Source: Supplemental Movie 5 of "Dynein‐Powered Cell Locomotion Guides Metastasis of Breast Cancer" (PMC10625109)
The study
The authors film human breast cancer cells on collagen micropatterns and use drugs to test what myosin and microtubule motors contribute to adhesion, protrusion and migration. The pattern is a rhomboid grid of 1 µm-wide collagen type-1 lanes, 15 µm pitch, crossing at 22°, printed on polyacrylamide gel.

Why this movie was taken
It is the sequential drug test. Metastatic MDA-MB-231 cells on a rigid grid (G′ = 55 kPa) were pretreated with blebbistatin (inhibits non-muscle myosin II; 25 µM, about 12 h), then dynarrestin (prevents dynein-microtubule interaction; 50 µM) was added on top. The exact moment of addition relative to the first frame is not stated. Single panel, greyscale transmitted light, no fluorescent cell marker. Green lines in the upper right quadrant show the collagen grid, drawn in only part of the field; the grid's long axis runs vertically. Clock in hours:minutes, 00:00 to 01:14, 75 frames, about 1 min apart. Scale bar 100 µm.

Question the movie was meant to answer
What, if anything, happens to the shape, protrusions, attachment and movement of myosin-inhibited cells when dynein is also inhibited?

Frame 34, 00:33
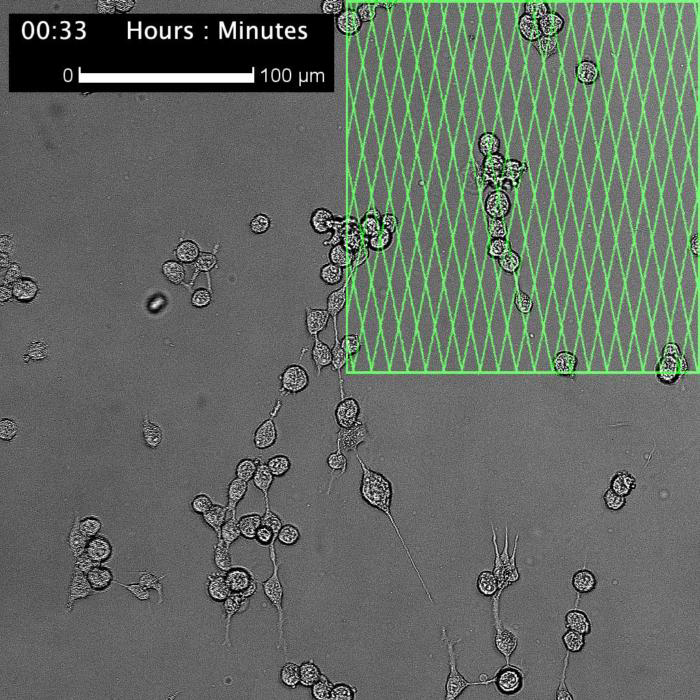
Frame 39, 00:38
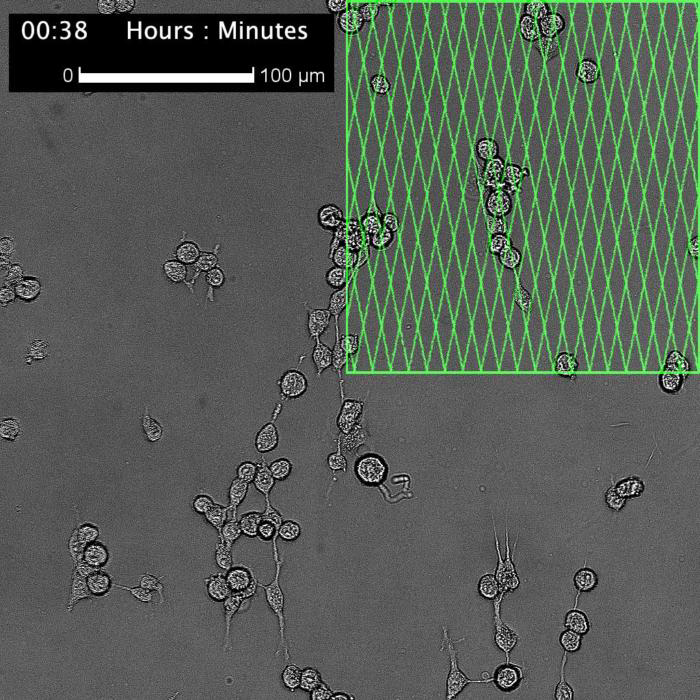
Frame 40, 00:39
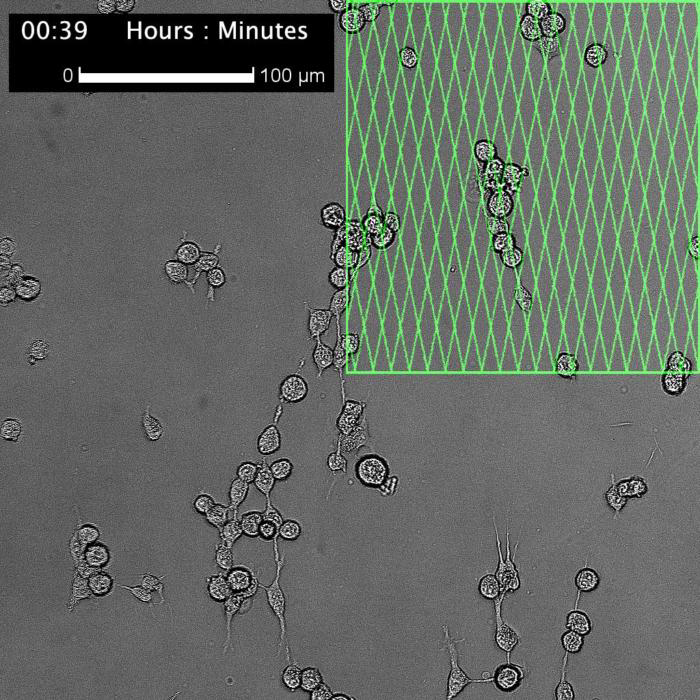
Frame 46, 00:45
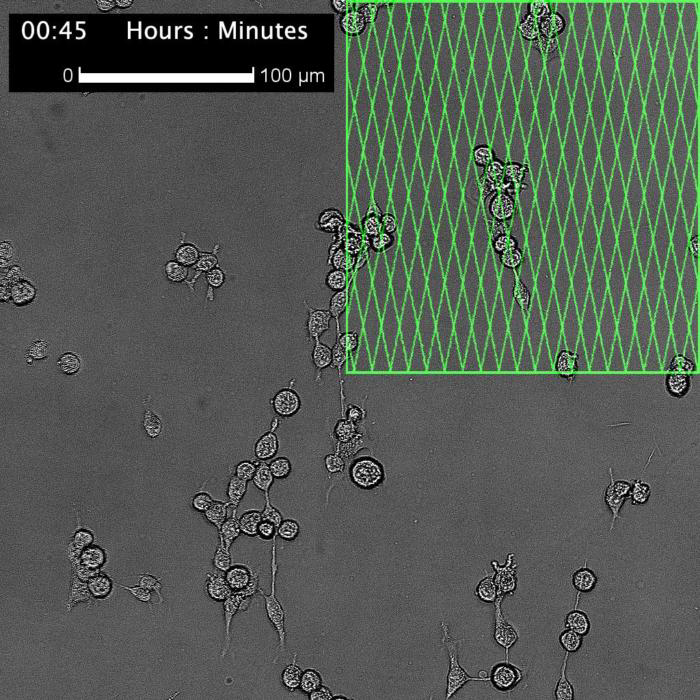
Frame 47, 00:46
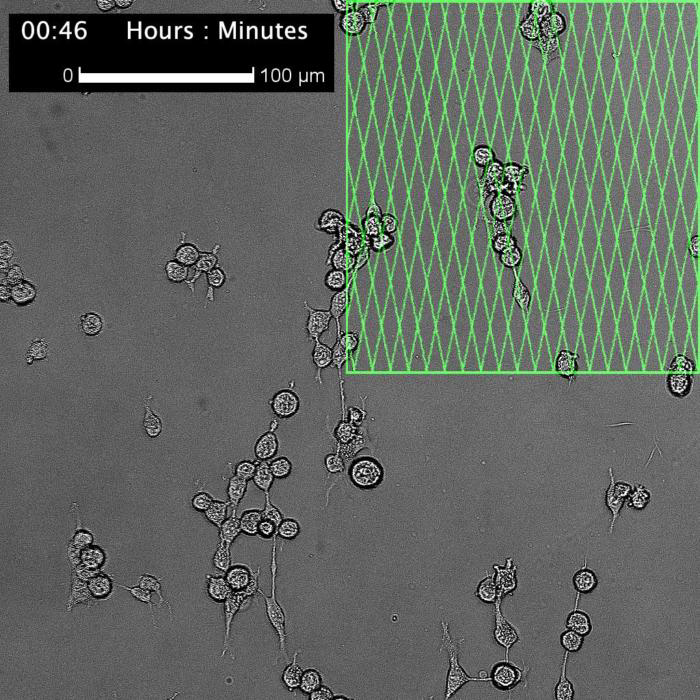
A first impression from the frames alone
One spindle travels steadily away from its network on a lengthening straight tether. Seen: while most cells are drawn toward neighbours, this cell slides outward in repeated steps of about 7-10 µm, roughly along the grid's long axis, until it abuts cells at the lower edge. Its rear link stays long and nearly straight. Inference: a surviving forward anchor may tow it, or it may be a rare cell that can crawl with both motors inhibited. Its long persistence in one direction and lack of a broad front are unexplained.

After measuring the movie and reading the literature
One cell crawls on after double motor block
In a film used to show that blocking myosin and dynein together stops breast cancer cells, one cell crawls about 33 µm in half an hour behind a regrown front arm, and thin arms reappear in at least 3 of 13 other cell groups, though it is unknown whether both drugs still work by then.

Two tests come first. Whether both motors are still blocked cannot be tested: the movie has no drug read-out and no repeat field. The test of towing by a neighbour came out mixed.

The movie is offered as evidence that cells without myosin II activity collapse once dynein is blocked. The first half shows that: arms shorten, bodies round up, neighbours gather. One flagged spindle keeps travelling. Over frames 34-63 it goes about 33 µm at 1.07-1.13 µm/min, 8° from the grid axis, while fixed debris stays put. It moves smoothly, not in steps. It had already started near frame 19. Its rear link thins and lengthens, with a kink from a side branch. It is one cell; others were not systematically tracked.

A front arm shrinks, regrows from about frame 26, forks, and reaches a round neighbour at frames 38-40. The cell moved at 0.6-0.8 µm/min before that contact, so towing did not start it. But speed does rise at contact in seven of eight track settings, for example from 0.71-0.93 to 1.01-1.19 µm/min, so the neighbour may help afterwards. The first movement also precedes visible front regrowth, so release from the left cluster may contribute. Crawling behind its own front is the best single reading, at about 55%; it is inferred from timing, not force.

Other cells partly agree. Outside the grid overlay, 4 of 13 cell groups gain thin arms without overlap, 4 drift up, 5 stay flat and none fall. One of the 4 is a metric error, as that cluster visibly loses arms, leaving 3 of 13. The clearest is an isolated pair on the right that regrows arms both ways. Total thin length rises from about 45 to 125 µm with the spindle excluded, but cell-body area never recovers. This is re-sprouting in part of one field, not full recovery.

The paper reports none of it in the parts read. It says the combination 'invariably' arrests or detaches cells. Fig. 3 draws zero speed, Figs 2 and S2 show 5 min only with empty morphometry panels, and S7 is blank. Fig. S3 shows shrink-and-regrow after blebbistatin alone. The nearest opened study found guided dendrites on grids needing Arp2/3 but not microtubules, so such crawling is known in kind. What remains new is its return after dynarrestin, in one field. Loss of drug activity is the leading ordinary cause. With nocodazole no obvious regrowth was seen in sampled frames, on a softer gel.

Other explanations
1. Towing by the lower neighbour (about 25% as main cause, more as a helper after frame 40). For: visible bridge at frames 38-44; speed rises at contact in 7 of 8 track settings. Against: 0.6-0.8 µm/min before visible contact; the neighbour stays within about 2 px in y in frames 34-73, although an anchored neighbour could still hold a link.
2. Passive relaxation after release from the left cluster (about 15%, likely as part of the start at frames 19-26). For: the left link narrows at frames 20-34 and motion precedes front regrowth. Against: 50 min of steady travel while a rear tether stretches.
3. Flow, drift or focus (<3%). Against: fixed debris and reference cells.
Why arms return, untested:
 a. Loss of effective drug, about 45% (blebbistatin light sensitivity and poor solubility, PMC4886532 abstract; dose 25 µM).
 b. Transient shock then protrusion with both motors off, about 25% (the paper shows this time course for blebbistatin alone).
 c. Incomplete inhibition or variable cells, about 30%; the 5 of 13 flat groups fit this.

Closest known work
Nearest opened: PMC6244288 (passages): carcinoma cells (mainly MDA-MB-468) on collagen grids make guided, Arp2/3-dependent dendritic protrusions under blebbistatin; microtubules dispensable for these and for dendritic directed migration on biaxial cues. Same: guided protrusion and migration without myosin and without microtubules. Left as new: only that arms and crawling return, after acute collapse, in the presence of added dynarrestin, in one field.
PMC10625109 (source, opened): same movie, reports collapse and arrest only; Fig. S3a shows shrink then regrowth for blebbistatin alone.
Not opened, abstract starts only: PMC5662575 (contact guidance without myosin), PMC6226003 (microtubule-actomyosin cooperation), PMC4886532 (blebbistatin light sensitivity). One search on dynarrestin reversibility gave nothing on protrusion recovery; that is a thin search.

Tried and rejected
Stepwise motion: rejected. Towing as sole cause from the start: rejected, since motion precedes visible contact; towing as helper: not rejected (speed rises at contact). My earlier claims of 'no speed jump at contact' and 'field-wide' recovery: withdrawn. Unguided follower: lost the cell. Drift script failed, replaced by debris tracking. First thin-process measure included the spindle; repeated without it and per group, where one positive proved false by eye. Movie 3 speed comparison not made (about 8 min per frame).

